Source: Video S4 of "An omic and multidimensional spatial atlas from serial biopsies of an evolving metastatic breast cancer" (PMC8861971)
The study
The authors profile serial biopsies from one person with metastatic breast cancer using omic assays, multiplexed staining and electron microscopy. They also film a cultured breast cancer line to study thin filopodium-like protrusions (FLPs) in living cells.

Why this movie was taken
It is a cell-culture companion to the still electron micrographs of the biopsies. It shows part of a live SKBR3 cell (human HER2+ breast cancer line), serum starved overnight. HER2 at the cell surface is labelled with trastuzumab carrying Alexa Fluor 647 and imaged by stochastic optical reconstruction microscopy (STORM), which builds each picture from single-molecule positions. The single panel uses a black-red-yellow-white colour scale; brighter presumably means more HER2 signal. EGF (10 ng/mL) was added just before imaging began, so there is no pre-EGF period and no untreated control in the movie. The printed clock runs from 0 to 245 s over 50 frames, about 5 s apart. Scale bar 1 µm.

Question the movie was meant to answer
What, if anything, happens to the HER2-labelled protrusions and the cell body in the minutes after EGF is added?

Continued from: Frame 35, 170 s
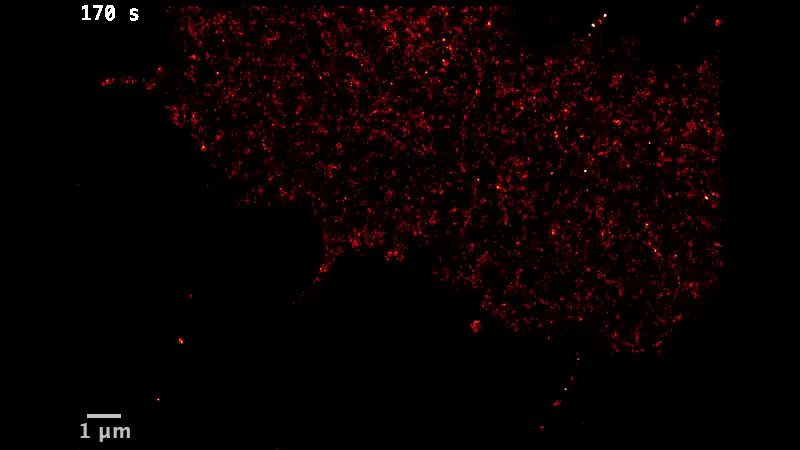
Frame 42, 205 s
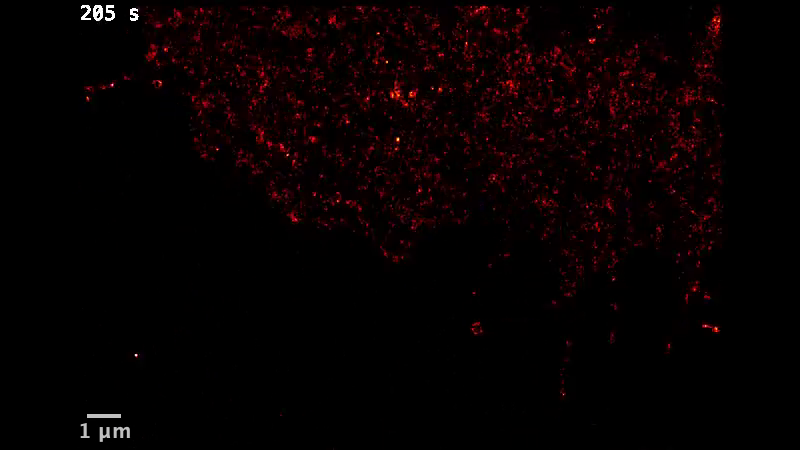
The cell's lower right margin now switches from spreading to withdrawal. It pulls back about 2.5-3 µm, mostly from about 175 s and at roughly 0.1 µm/s, and the centre-right margin retreats with it. HER2-marked strands remain. One ends within about 0.2 µm of the tip of a short far-right protrusion that the sheet had buried, so at least some are earlier protrusions, or their adhesion sites, re-exposed as the sheet leaves. Loss of actin assembly against membrane tension and actomyosin pulling would fit, although lifting from the imaging plane could exaggerate it.

Elsewhere, the centre-left margin fills its notch by about 190 s, then retreats by up to 1 µm, supporting protrusion-retraction cycles. The upper-left protrusion extends its tip by about 0.5 µm more.

The longest protrusion's tip is detected only intermittently, but sparse HER2 at 200 s still lies at its original site, so it probably holds while the retreating margin exposes more shaft. That shaft now runs at a steeper angle, because its junction with the body has shifted sideways. The HER2 body stays fixed; scattered spots toward the margin tentatively support a tether.

In gastric carcinoma cells, single EGF-induced extensions are transient but the increased ruffling can last up to an hour (PMC3459943), so this reversal could also be spontaneous.

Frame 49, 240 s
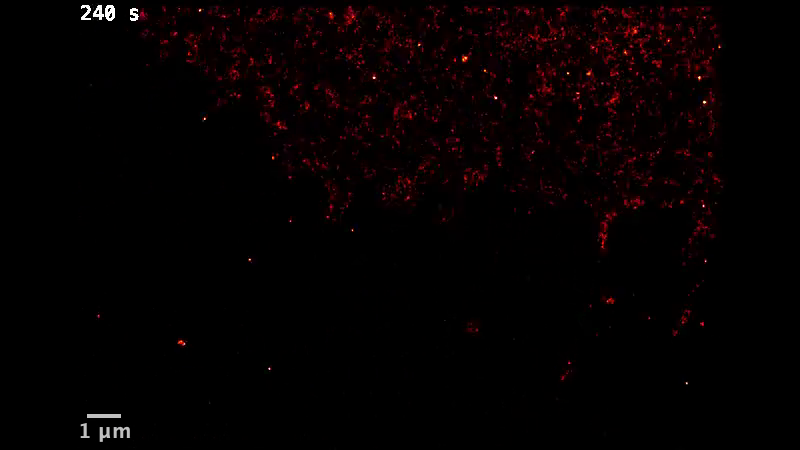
The cell now withdraws along most of its visible margin, so the reversal that began at the lower right has become broad. There the sheet loses about another 2 µm, hollowing out by 215 s between two HER2-marked strands. By 220 s one runs almost continuously to the longest protrusion's outer tip, which is still at its original site, supporting old protrusions re-exposed as the sheet leaves. The left flank recedes slowly from about 210 s and faster after 230 s, up to 2 µm in total; the centre pulls back about 1.5 µm. Actomyosin pulling and membrane tension probably now outweigh actin assembly, although lifting from focus could contribute.

As the left flank withdraws, a short strand reappears from 230 s with its end close to the forked protrusion's former tip, another sign that adhesion sites outlast burial. The upper-left protrusion remains long until 230 s but is no longer traced at 235 s, suggesting tip release or undersampling.

A short spike points from the margin toward the fixed HER2 body between 210 and 230 s. It could be a tether, but it also lies along the former path of the long central protrusion that retracted, so it may instead be another retraction fibre.

Spreading then retracting suits a transient EGF response, but spontaneous cycling remains possible. Sparser HER2 could be bleaching rather than internalisation.

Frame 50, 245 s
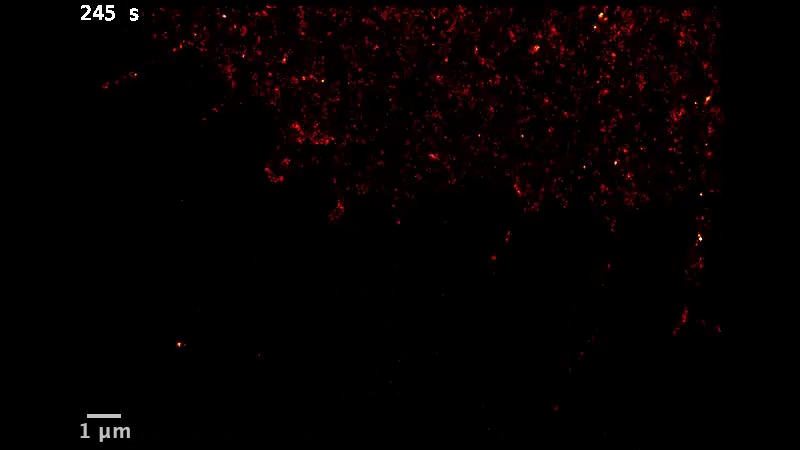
The cell ends the movie partly withdrawn, with little further change in these 5 s: the central margin draws back by perhaps 0.5 µm while the lower right edge roughly holds, so retraction may be slowing there. The upper-left protrusion is traced by HER2 again along its former distal path. Its apparent loss at 235 s was therefore probably undersampling, not tip release.

Below the centre-right margin, a broken line of HER2 points toward the site of the fixed HER2 body, which is itself not detected in this frame. The line follows the spike seen before, so a thin tether and a retraction fibre on the old central protrusion's path both remain possible. Sparse spots still follow the longest protrusion to its original tip site, and the far-right strand persists, as expected of adherent retraction fibres. The short HER2-dense stub between them is mostly untraced, through retraction or sampling.

Overall, the cell spread over its existing protrusions and then retracted, re-exposing some strands. That fits transient EGF-driven Rac signalling followed by contractility, but without a control or actin label neither cause is established.

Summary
This SKBR3 cell carries HER2 over its surface, including thin protrusions that probably contain bundled actin. At 0 s it already has many, the longest about 10 µm. Until 40 s shafts bend, touch and separate and a few short protrusions retract, but most long tips stay in place. The body reshapes without net spreading: its left flank advances by about 1 µm while a notch opens in its lower margin. From about 50 s it also advances on the right, at roughly 0.1 µm/s, fitting sheet-like actin assembly. By 120 s these advances form one broad front, and the visible body area roughly triples between 40 s and 140-175 s. Several protrusions withdraw their tips, including a central one that loses about 3 µm by 70 s. Others keep their tips while the sheet covers them from the base, so by 135 s few remain exposed. The margin becomes uneven by 170 s, withdraws at the lower right by 205 s, and recedes broadly by 240 s, leaving HER2-marked strands; much of the gained area is still covered at the end. EGF-driven Rac signalling followed by actomyosin pulling could explain this, but neither actin nor signalling is labelled.

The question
The movie answers partly. It shows clearly what happened: protrusions first rearranged (0-40 s), then the body spread over them while some retracted (50-135 s; compare 40, 80 and 135 s), and finally the margin withdrew (170-245 s). Protrusions mostly shortened or were buried, with little outgrowth. The movie does not show that EGF caused any of this. It has no pre-EGF period or untreated control and follows part of one cell. The label is a further confounder: unlabelled trastuzumab alone redistributes HER2 and induces ruffles in SKBR3 cells (PMC5601125). Nor does the movie settle what happens to HER2: the sparser late signal could reflect bleaching, dilution, focus or internalisation. Sparse sampling also makes brief losses unreliable.

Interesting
1. The sheet advances along shafts whose tips stay fixed. Protrusions may act as anchored guides or membrane stores for spreading. I am confident of the burial, but unsure of the role. Imaging actin and paxillin, with Arp2/3 inhibited or shafts laser-cut, would test this.

2. Protrusion tip sites outlast the spreading. The longest protrusion's tip is still marked at its original site at 220 s, and two strands re-exposed after burial, at the far right and the left flank, end within a few tenths of a micrometre of old tips. In fibroblasts, filopodial adhesions mature when a lamellipodium overruns them and cycles back (PMC4167701), which would explain this. Confidence is fairly high for the shared sites, low for adhesion maturation or reuse. Longer live imaging with membrane and adhesion markers, and repeated EGF pulses, would test it.

3. A HER2 body stays fixed outside the cell from 0 s to 240 s, within about 0.2 µm, and a smaller ring holds its place between two left protrusions. Because the first precedes its neighbour's tip withdrawal, that event did not deposit it. Either may be membrane left by earlier retraction, such as a migrasome, which forms on retraction fibres (PMC11473597), or a tethered protrusion end. Confidence is high that they are adherent, low about their identity. Correlative electron microscopy, a second membrane label and migrasome markers would help.

